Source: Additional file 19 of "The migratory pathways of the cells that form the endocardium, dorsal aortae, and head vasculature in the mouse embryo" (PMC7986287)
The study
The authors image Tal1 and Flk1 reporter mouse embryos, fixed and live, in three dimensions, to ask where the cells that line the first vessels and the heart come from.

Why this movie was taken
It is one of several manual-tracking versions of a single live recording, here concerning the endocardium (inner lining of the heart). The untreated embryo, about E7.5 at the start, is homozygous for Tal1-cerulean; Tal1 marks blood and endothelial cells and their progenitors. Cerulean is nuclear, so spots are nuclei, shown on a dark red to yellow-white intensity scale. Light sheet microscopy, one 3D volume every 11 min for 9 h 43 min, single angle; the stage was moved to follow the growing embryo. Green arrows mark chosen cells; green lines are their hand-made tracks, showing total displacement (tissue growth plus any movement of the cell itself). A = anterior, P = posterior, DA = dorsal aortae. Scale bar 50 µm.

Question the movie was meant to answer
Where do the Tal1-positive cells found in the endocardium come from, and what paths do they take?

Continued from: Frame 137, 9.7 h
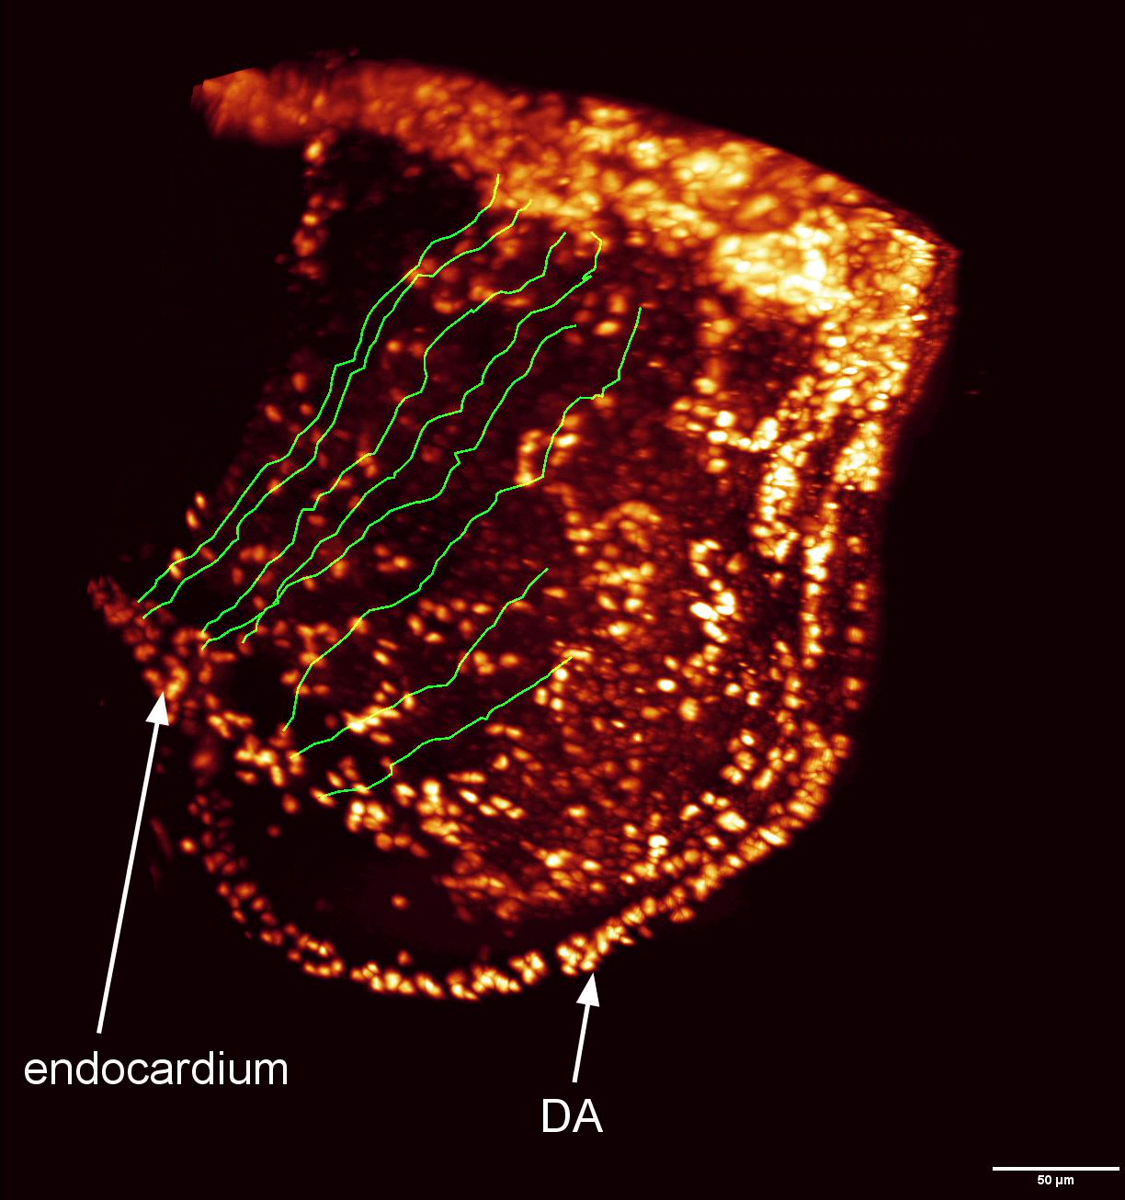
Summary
Tal1-positive progenitors organize into the first embryonic vessels while the mesoderm beside the heart is carried anteriorly and distally. At 0 h, an arc of separate nuclei already links the flank to the endocardial region. Between 2.6 and 3.8 h, scattered nuclei at the distal edge draw into the line later labelled dorsal aorta, and the tracked cells and their neighbours form an oblique band that meets the endocardial row. From 5.8 h, tracking adds more distal flank cells, which head toward a chain of nuclei beside the row. This chain becomes cord-like by 7.2 h and compacts by 8.8 h. From about 8.5 h, nuclei on the flank behind the stream gather into loops, probably a first capillary network.

The five cells tracked from the start each end roughly 215–225 µm away, and in each interval nuclei in the endocardial row move about as far as the leading pair. Nuclei along the posterior wall also slide distally, about 85 µm in all and mostly after 2 h, but barely anteriorly. Part of the distal movement is therefore shared by the whole embryonic region, while the anterior part belongs to the heart side. Regional growth, folding and embryo rotation or stage correction probably carry most of the flow. Changed spacing and local convergence suggest additional rearrangement. The volume change near 5.1 h limits comparison across that time.

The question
Partly answered. The tracked Tal1-positive cells start at the distal edge of the dense, yolk-sac domain and on the upper flank, posterior to the labelled endocardium. They travel distally, then anteriorly, until they border the endocardial population (0, 3.8, 5.8 and 9.7 h). More distal flank cells approach the cord beside it (5.8–9.7 h). Following the tissue itself back from 9.7 h, the patch now labelled endocardium leads to the flank side of the 0 h arc, lateral to the spot labelled then. This estimate is less certain before 5 h. Together these support a lateral contribution, as described for angioblasts of extraembryonic and lateral plate mesoderm in chick and mouse (PMC5400512). However, the endocardium already contains Tal1-positive nuclei at 0 h, whose origin is not shown, and no tracked cell clearly enters deep into it. Local Tal1 activation is not excluded. The similar displacements show shared transport; active migration remains unproven. None of the marked cells comes visibly from deep within the yolk sac.

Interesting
1. *An anterior link between endocardium and aorta.* A curved line of nuclei nearly joins them at 7.2 h and looks almost continuous at 9.7 h. It could prefigure the first arch artery. Moderately sure of the alignment, unsure of connection. Test: stain PECAM1 in 3D and inject dye once circulation begins.

2. *Lumen or Tal1-negative tissue?* Nuclei surround a nucleus-poor patch beside the heart at 9.7 h, and parts of the aortic line look double. The patch has been there since about 5 h, so it may be unlabelled heart mesoderm or a body cavity. The double line could be two vessel walls or the left and right aortae seen in projection. Low confidence in lumens. Test: optical sections with a membrane reporter and podocalyxin staining.

3. *Uneven spacing within a shared flow.* The third to fifth cells finish close together, while the sixth ends toward the distal cord. Neighbours may be sorting between endocardium and adjacent vessels. Low confidence, since depth is hidden. Test: subtract motion of labelled Tal1-negative mesoderm in 3D, then photoconvert single flank cells and follow their fates.

